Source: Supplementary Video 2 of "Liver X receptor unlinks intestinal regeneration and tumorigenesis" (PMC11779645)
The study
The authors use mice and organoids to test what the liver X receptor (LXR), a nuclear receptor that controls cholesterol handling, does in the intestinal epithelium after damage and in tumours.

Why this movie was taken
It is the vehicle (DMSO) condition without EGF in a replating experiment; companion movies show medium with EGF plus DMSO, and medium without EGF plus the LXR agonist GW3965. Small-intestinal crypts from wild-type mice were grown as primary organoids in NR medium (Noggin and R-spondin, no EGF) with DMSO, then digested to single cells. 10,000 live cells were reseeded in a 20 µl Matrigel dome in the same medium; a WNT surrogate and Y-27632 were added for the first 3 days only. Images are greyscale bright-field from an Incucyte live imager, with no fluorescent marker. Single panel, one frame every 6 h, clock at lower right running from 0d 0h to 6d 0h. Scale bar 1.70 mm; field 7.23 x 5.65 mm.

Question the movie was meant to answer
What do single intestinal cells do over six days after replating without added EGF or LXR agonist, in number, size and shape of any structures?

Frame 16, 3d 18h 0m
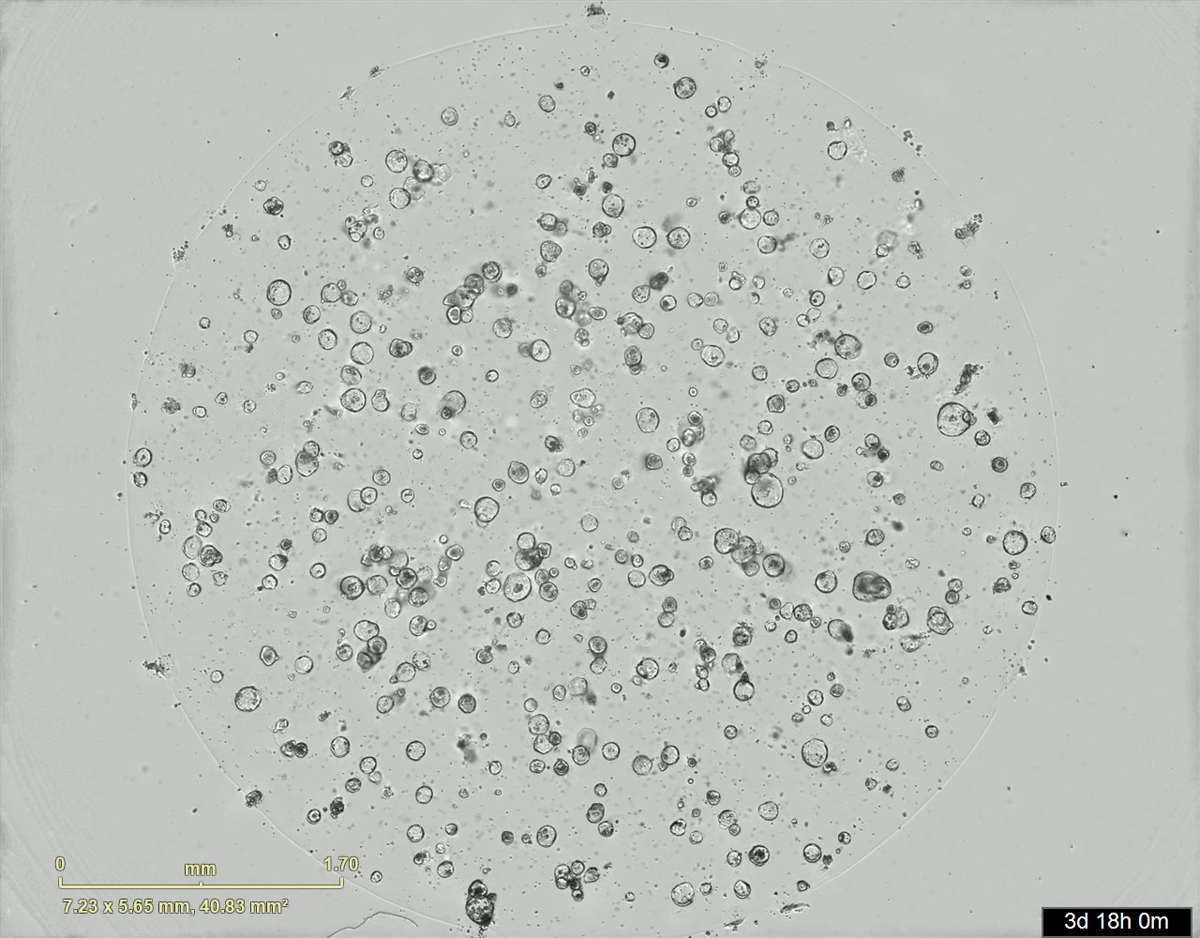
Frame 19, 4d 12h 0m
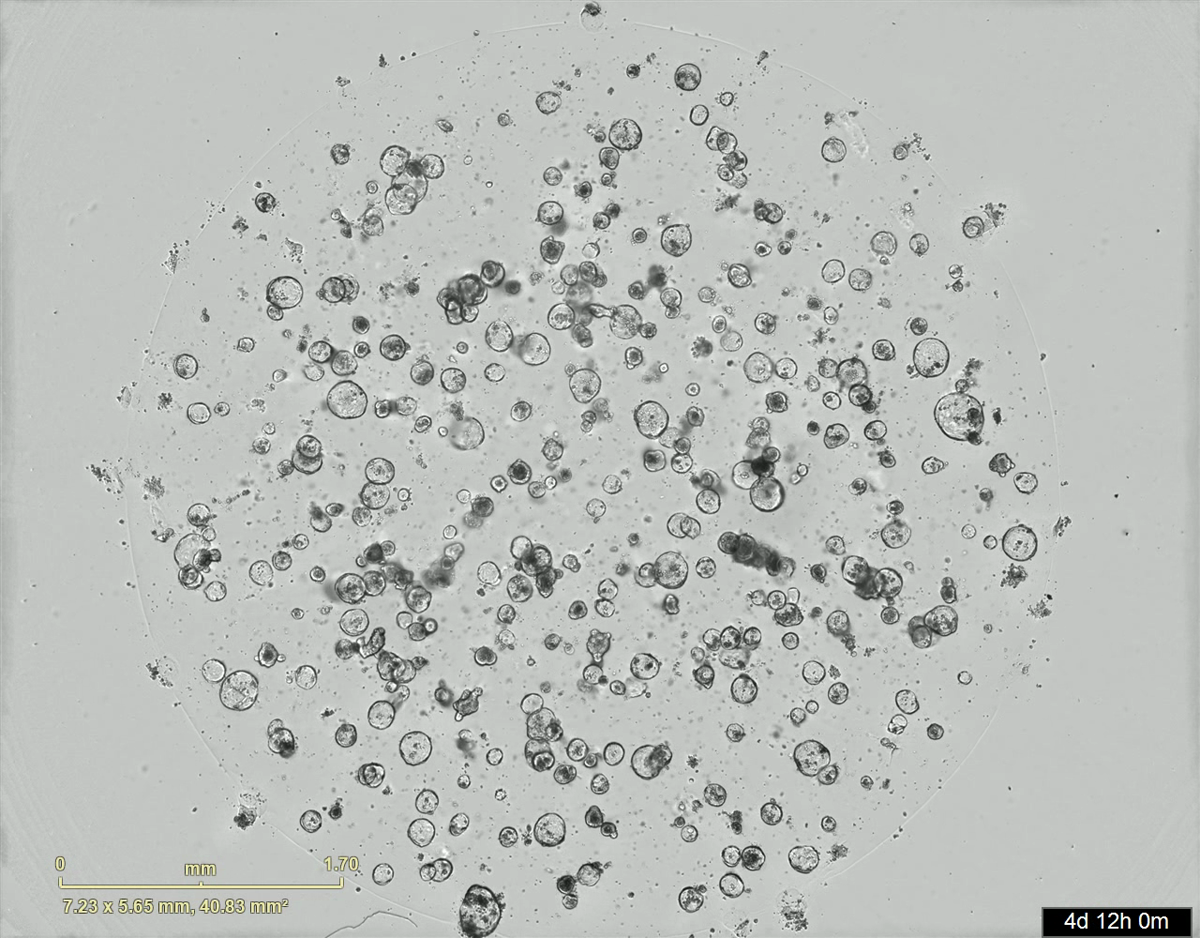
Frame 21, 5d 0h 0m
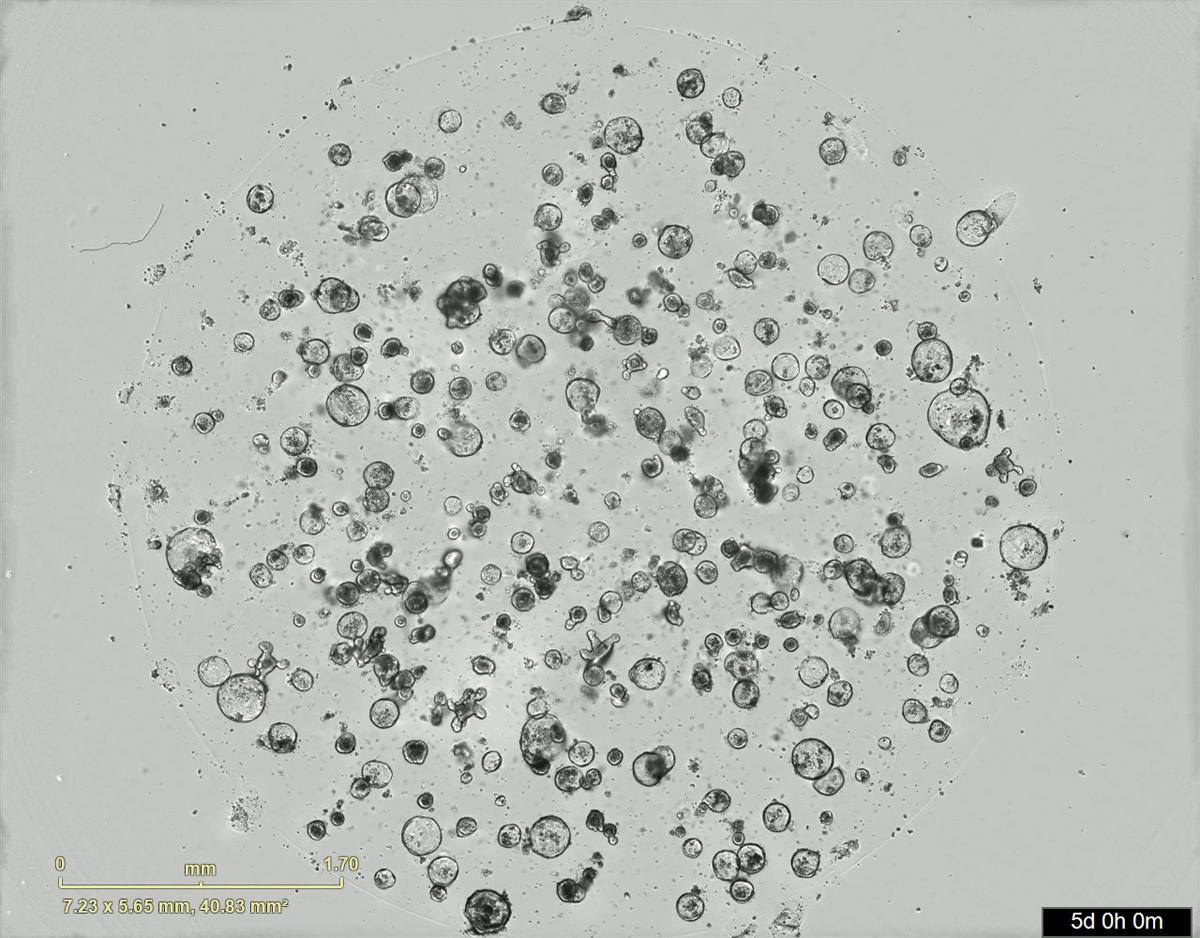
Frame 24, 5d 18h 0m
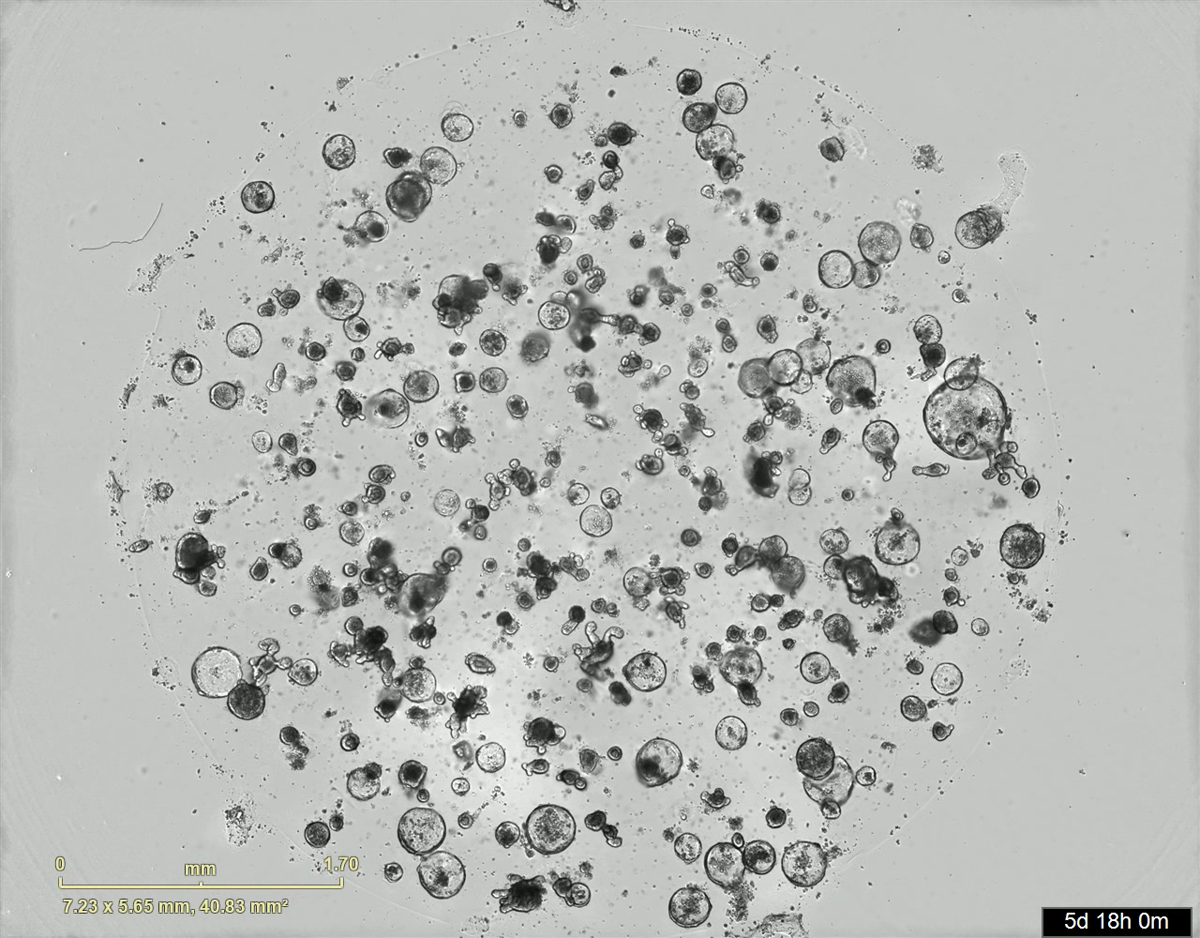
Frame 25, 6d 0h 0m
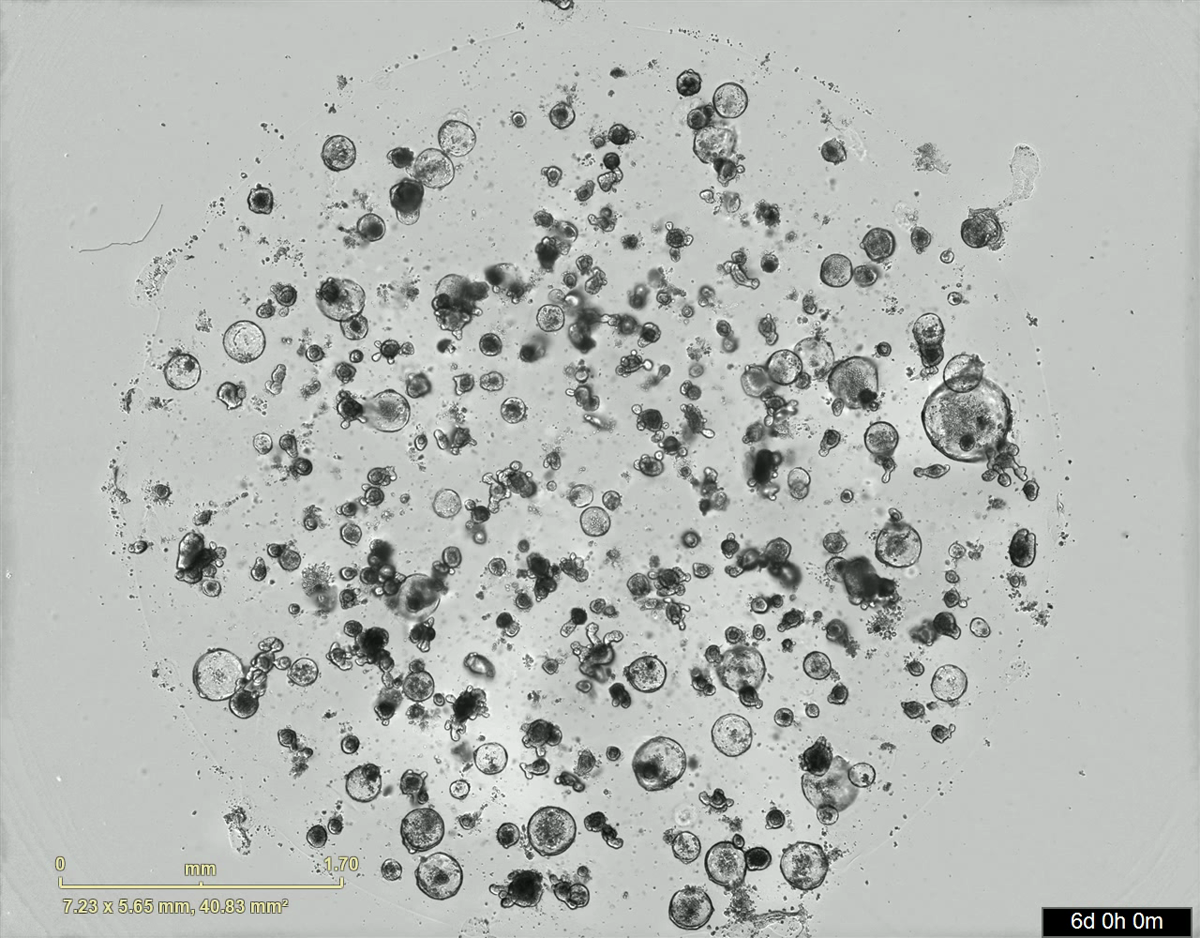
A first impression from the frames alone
Darkening before collapse may be the wall thickening, not only shed cells filling the lumen. Seen: one of these cysts goes from clear to evenly granular across its whole face within one 6 h interval, before most of the shrinkage. My notes read this as shed cells. Inference: filling a lumen evenly this fast would need a burst of shedding or secretion, and shed material might settle or form a core, as in other cysts here. A flat wall changing to tall columnar cells across the whole sphere would also look evenly dark, and could come before fluid loss as cells differentiate. Buds that lengthen afterwards show that the wall stayed alive, which a mass die-off explains less easily. If so, the granular stage would mark a change in epithelial state that precedes budding.

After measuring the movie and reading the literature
Grainy cysts: contents more likely than thickened wall
Hollow balls of mouse gut cells turn grainy as they begin to deflate, and the grain looks more like material in the cavity than a thickened wall, although these images cannot prove which it is.

Do cysts that turn granular before collapsing show a thickening wall rather than material in the cavity? Bright-field at 6 µm per pixel every 6 h cannot settle it. Membrane and death dyes are needed, and my profile test failed to recognise a visibly thick wall in one real control. What follows is a balance of evidence.

The grain is real in one of two named cysts. The upper-left cyst rises in inner optical density from 0.079 at 5d 0h to 0.217 at 5d 6h and 0.467 at 5d 12h, then buds. Speckle was already building, and by 5d 6h it had lost 21% of its peak area. The lower-left cyst is not granular at 5d 6h; it darkens by 5d 18h while losing 45% of its area. Background and sharpness are steady.

Fast darkening goes with shrinkage: 1 of 92 steps at steady or growing radius, 15 of 19 at collapse. In 30 of 45 granular cysts over three small-intestine movies, the first granular frame is already past peak size. Darker cysts are likelier to collapse next here (p=0.0002), less clearly with GW3965 (p=0.026), not significantly with EGF (p=0.13).

A filled ball fits better than a thick shell in 37 of 45 granular cysts. The upper-left cyst's rim is no wider at its granular stage, and by inference its wall could have thickened only 1.26-fold. After collapse its likely wall is a pale band around a much darker core (0.21 against 0.59). A neighbour fills slowly without lasting shrinkage.

Several results cut the other way. Among evenly granular frames the ball wins only 6 of 14, though that subset is chosen for flatness and includes overlaps. The lower-left cyst is a tie. The pale band is clear in 20 of 33 collapsed cysts. Darkening exceeds simple concentration.

I favour luminal contents (about 60%), with wall thickening mainly following contraction; a shared early wall change (20%) or mainly the wall (12%) remain open. Shed cells are an inference.

The paper reports plating, budding and, for reviewers, total area, not this stage. Deflation before budding, dead cells in the lumen and cystic-to-columnar or budding transitions are in print. What is left is a count linking grain to deflation: modest interest.

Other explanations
1. Mixed, about 20%: early wall change (rounding, crowding, modest thickening) contributes as much as contents. For: even-grain profiles 6 of 14 ball, darkening beyond concentration. Against: 37 of 45 granular cysts ball-like.

2. Wall turns columnar before fluid loss and makes most of the grain (first reader), about 12%. For: same even-grain result; A buds afterwards. Against: A's rim unchanged at frame 22, the 1.26-fold volume limit, and 30 of 45 granular cysts already past peak size.

3. Mass death of the wall, about 3%. Against: A buds afterwards.

4. Local focus or display artefact, about 5%. Against: stable background and field sharpness; a rising or sinking cyst cannot be wholly excluded.

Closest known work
Nearest: PMC11999871 (passages read). Lumen volume falls 20-80% from bulged to budded intestinal organoids and reduction at the onset is required for budding. Same: deflation then budding. Differs: no bright-field grain stage in the passages read.

PMC9079111 (passages read): extruded dead cells and debris fill the lumen of intact mouse intestinal organoids. Same: likely source of the grain. Differs: permeability assay, no link to collapse.

PMC13534601 SWIFT (passages read): bright-field tracking of cystic, columnar, budding and dying organoids; less Wnt favours cystic-to-columnar or budding. Same: state sequence. Differs: colon, tracked day to day; wall not separated from lumen in the passages read.

PMC10067441 Tellu (passages read): shape classes, no grain stage.

PMC7611267 not in the open collection.

Left as new: only a count linking luminal-looking grain to deflation in single cysts.

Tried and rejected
First circle tracker locked onto wrong edges for A, C and D; replaced and overlaid. Pure concentration by shrinkage falls short. Global focus or display change rejected. Wall depth from edge-to-core rise is unusable in granular cysts because it follows central clumping. A real thick-wall control for the profile test failed. Grain as a general predictor of collapse: strong in the main movie (p=0.0002), weaker in GW, not significant in ENR, and confounded by shrinkage under way. Single-circle fits fail on budded shapes (A frames 24-25). A check crashed before the GW movie; a check completed it.

